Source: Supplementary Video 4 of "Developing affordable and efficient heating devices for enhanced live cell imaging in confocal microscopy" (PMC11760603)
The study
The authors build two low-cost heaters for a confocal microscope stage, an aluminum heat plate and a wireless mini-heater (a copper coil on a glass slide, heated by electromagnetic induction), and test them by imaging fluorescent proteins in living Arabidopsis thaliana seedlings and cells during heating.

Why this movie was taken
It tests the wireless heater on isolated plant cells. One protoplast (a leaf cell with its wall digested away) from a 35Spro::YFP-eEF1Bβ1 plant sits in W5 medium in an adhesive imaging chamber on a slide, with the heater set to 42°C. Green is YFP fused to the translation factor eEF1Bβ1; no other channel is shown. Single panel, Leica SP8 confocal, 40× immersion objective. Six frames; the printed clock runs from 0 min (before heating) to 10 min, and the matching figure uses 2 min steps. No scale bar is visible in the frames seen. Whether each frame is a single plane or a projection is not stated.

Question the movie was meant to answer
How is YFP-eEF1Bβ1 distributed in the cell before and during heating at 42°C, and does this change over time?

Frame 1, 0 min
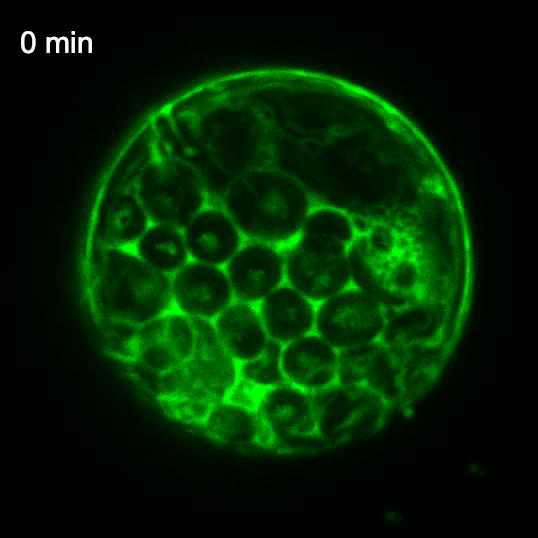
This is a single Arabidopsis leaf protoplast, rounded up because, without its wall, only the plasma membrane holds it in W5 medium. The reporter, YFP-eEF1Bβ1, is a subunit of the exchange factor that reloads eEF1A with GTP so it can keep bringing aminoacyl-tRNAs to ribosomes. The tag therefore shows where part of the elongation machinery sits, not how fast the cell makes protein. Heating to 42°C will test whether that distribution holds. In Arabidopsis seedlings, heat halves the loading of mRNAs on polysomes [PMC3747205], and in heated plant cells mRNAs and some translation factors gather in cytoplasmic granules [PMC7570210].

Before heating, YFP-eEF1Bβ1 fills the cytoplasm in a diffuse, continuous pattern. It forms a thin, smooth rim at the cell edge and bridges between the large rounded bodies that exclude it. The rim is probably cortical cytoplasm plus some protein at the plasma membrane, where this factor has been reported in root cells [PMC3260303]. The excluded bodies are probably chloroplasts, judging by their size relative to the cell and their packing, though no chlorophyll channel confirms this. The faint signal over their centres may be cytoplasm from above or below. A large dark region crossed by thin strands is probably vacuole. Beside it, a lacy patch is cytoplasm threaded around small organelles or vesicles, so its bright spots need not be granules. No clear population of discrete condensates stands out, and the nucleus cannot be identified with confidence. The smooth, intact outline suggests a sound membrane.

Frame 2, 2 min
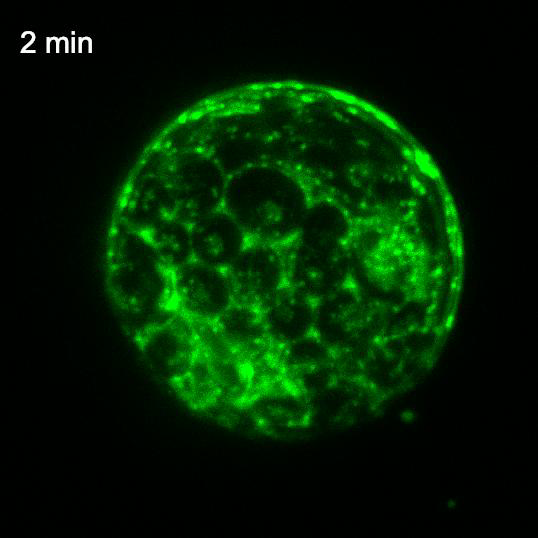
YFP-eEF1Bβ1 begins to gather from its even cytoplasmic pool into many small foci within the first 2 min of heating. The smooth cortical layer is now beaded, and discrete spots dot the formerly dark vacuolar region and the cytoplasm between organelles. Most of the protein still lies in diffuse signal, especially in the cytoplasm-rich patches, so the shift has only started.

The speed favours existing protein assembling, since new synthesis would need longer. These may be early stress granules, formed as heat represses translation and mRNAs freed from polysomes condense with translation factors. Without a granule marker or a reversal test, heat-induced aggregation, or cytoplasm squeezed between vesicles, could look similar.

The cell's profile is also about 9% narrower, retracting unevenly around its edge. Several central rounded bodies keep their size and spacing, while bodies nearer the most retracted side are displaced inward and others lose their continuous cytoplasmic rims. Water loss would fit, and it matters here: in root cells a YFP fusion of this same protein sometimes formed bright dots after osmotic shrinkage without heat [PMC3260303]. A change of focal plane could also narrow the profile and explain some rearrangement, but less easily beading around so much of the cortex. The outline remains intact.

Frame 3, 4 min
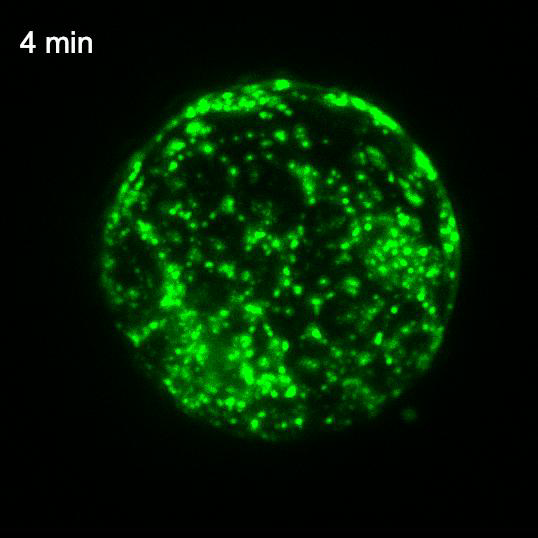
YFP-eEF1Bβ1 is now condensing throughout the cytoplasm, and the diffuse pool is being depleted as the foci grow. The weak beads seen at 2 min have given way to many bright, compact, roughly round foci. The continuous rims and bridges between the large bodies have mostly broken into separate spots with dark gaps. Some haze persists, mainly in the thickest cytoplasm, so conversion is incomplete.

The cell width and main cytoplasmic patches are nearly unchanged, and foci lie where diffuse cytoplasm was. This weakens a focal shift or cytoplasm squeezed between vesicles as the main explanation, and favours local assembly of existing protein. Foci could enlarge by recruitment or by merging; 2 min gaps cannot separate these, and bright pixels may exaggerate size.

The pattern fits stress granules forming as translation is repressed, but misfolded-protein aggregates remain possible. The cell outline stays intact, arguing against lysis as the cause of the diffuse signal's loss.

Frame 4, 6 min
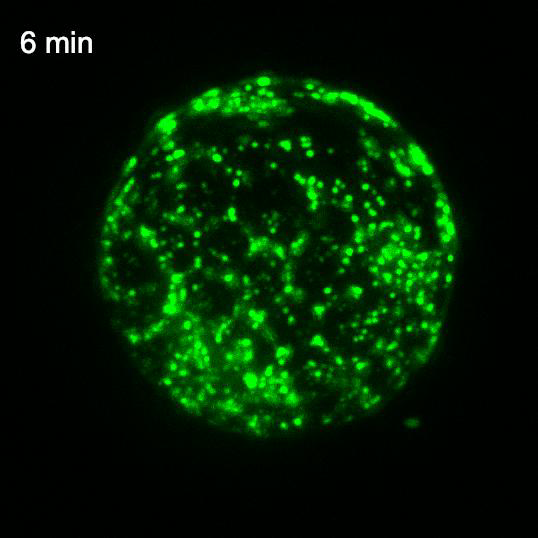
The switch from diffuse to condensed YFP-eEF1Bβ1 is slowing: most of the visible conversion happened by 4 min, and this interval mainly refines and rearranges existing foci. They are similar in size and abundance but stand out more sharply in the cell interior, where the haze between them has thinned a little. Some diffuse signal remains in the thickest cytoplasm, so part of the pool is probably still unassembled or in foci too small to resolve.

Much of the interior behaves as one block. Its foci, including a short chain beside the dark, probably vacuolar region, keep their arrangement and stay in step with a fragment outside the cell, while the cell edge and the largest cytoplasm-rich patch slip past them by roughly 2–3% of the cell's diameter. The cortex and the interior can therefore shift relative to each other. Near the cortex, foci change neighbours. Adjacent foci mostly stay separate, so widespread fusion is not evident. They may be confined to thin cytoplasm between vacuole and organelles, though 2 min sampling would miss fast back-and-forth movement.

The slowdown could mean that recruitable protein is running low or that assembly and exchange are nearing balance. The cell keeps its width and outline, so it shows no sign of rupture.

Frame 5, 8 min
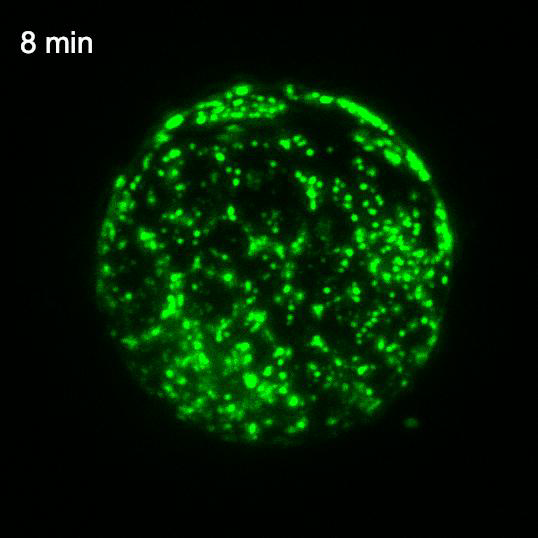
YFP-eEF1Bβ1 has settled into a largely stable, condensed distribution: the system now holds its foci rather than making many more. Local conversion continues in the thick cortical patch, where haze has resolved into separate foci with darker gaps. Some diffuse signal persists in the other cytoplasm-rich areas, so a soluble fraction probably remains.

The branched chain beside the probable vacuole and many nearby foci keep almost the same positions, and closely spaced neighbours stay distinct. In Nicotiana leaf cells, streaming carries organelles at about 1 µm or more per second [PMC4591342]. This stillness therefore suggests that streaming here is weak or that the foci are held by cytoskeleton, membranes or crowded cytoplasm. The lack of obvious fusion could mean gel-like assemblies or simply liquid ones kept apart. Stable position does not rule out molecular exchange, which would need photobleaching to test.

The cell edge moves instead: the whole outline slides past the still interior by about 1.5% of the cell's diameter, inward on one side and outward on the opposite side, with no change in width. Cortical foci and the largest cytoplasm-rich patch go with it, reversing part of the offset of the previous 2 min. This is displacement of the cortex, not further shrinkage, and the outline remains intact.

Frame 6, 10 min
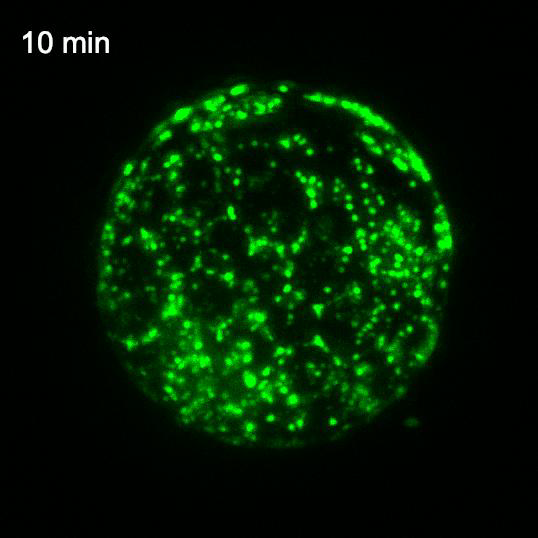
YFP-eEF1Bβ1 remains condensed to the end of the recording. Most of the switch took about 4 min, and the foci then persisted under continued heating, neither dissolving nor merging into a few large bodies. Some haze in the thickest cytoplasm suggests that conversion is still incomplete, though foci above or below the focal plane could add to it. Foci and haze both dim slightly together, which fits bleaching or heat-weakened YFP better than further assembly.

Mobility differs within the cell. The branched chain and its neighbours beside the probable vacuole barely move, while the thick cortical patch rearranges: its rows of foci break into new clusters, and spots on the adjoining cortex appear displaced along the cell edge. Because the interior stays registered, whole-cell drift cannot explain this. Local cytoplasmic flow or a small tilt of the cortex could, so the cytoplasm is probably not uniformly rigid.

The intact outline and dark, protein-excluding compartments argue against gross lysis. Stress granules remain plausible, but distinguishing them from misfolded aggregates or light damage needs a granule marker, cooling to test reversal, and an unheated, equally illuminated control.

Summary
In this leaf protoplast, heating moves YFP-eEF1Bβ1, a subunit of the exchange factor that recharges eEF1A with GTP for translation elongation, from a diffuse cytoplasmic pool into condensed foci. At 0 min the protein fills a smooth rim at the cell edge and the bridges between large excluded bodies, probably chloroplasts. By 2 min the cortex is beaded and small foci dot the cytoplasm, though most signal is still diffuse. The largest conversion comes between 2 and 4 min, when bright, compact foci take over and continuous rims mostly break up. From 6 to 10 min the foci persist: interior ones hold their places, cortical ones rearrange, and some haze remains in thick cytoplasm.

The speed, and the loss of diffuse signal where foci appear, favour assembly of existing protein. In heated plant cells, translation is repressed and mRNAs gather with translation factors in stress granules [PMC7570210]. In yeast, another eEF1B subunit, eEF1Bγ2, enters heat-induced stress granules, and at milder heat joins foci of the P-body protein Dcp2 [PMC3581570]. These foci are probably related assemblies, but heat aggregates remain possible. The intact outline argues against lysis.

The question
Before heating (0 min), YFP-eEF1Bβ1 is diffuse and continuous in the cytoplasm, without a clear population of foci. During heating its distribution changes: foci are visible by 2 min, dominate by 4 min, and remain through 6, 8 and 10 min with only local rearrangement and incomplete loss of haze.

The movie answers the descriptive question clearly for this one cell; the 0, 2 and 4 min frames show the change and 6–10 min its persistence. The study's hypocotyl movie supports it: with the same reporter and heater setting, foci appear by 5 min and persist to 110 min. The cause is answered only partly, because there is no unheated, equally illuminated control and no temperature readout at the cell. Total signal also falls by about a quarter over 10 min, so bleaching, heat-weakened YFP or a focal shift may account for some of the late loss of haze. The movie does not identify the foci, test reversal or measure translation.

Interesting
1. The cell profile narrows about 9% by 2 min, then changes little. If real, a sphere would lose about a quarter of its volume, and crowding could promote condensation. A YFP fusion of this protein sometimes formed dots in root cells after osmotic shrinkage alone [PMC3260303]. However, the hypocotyl cells form foci on heating without visibly shrinking, so shrinkage is probably not required. Confidence in real water loss is low to moderate, since a focal shift fits too. Test with z-stacks, and with osmotic shrinkage without heat.

2. Faint signal over some excluded bodies gives way to clusters of faint foci, clearest over the largest body. They are about half as bright as those in thick cytoplasm but nearly as wide. This fits a thin cytoplasmic layer over the bodies with less protein to supply each focus, or foci lying out of focus. Confidence is low. Test with a chlorophyll channel and by relating focus content to local cytoplasm in 3D.

3. Interior foci keep their arrangement from 6 to 10 min, while the cell edge and cortical foci slide past them by about 2% of the cell's diameter, one way by 6 min and partly back by 8 min. The interior may be tethered or confined, or streaming weakened, with the cortex only loosely coupled to it. Confidence is high for the positions at 2 min sampling, low for the cause. Test with fast imaging, actin disruption and photobleaching of single foci.

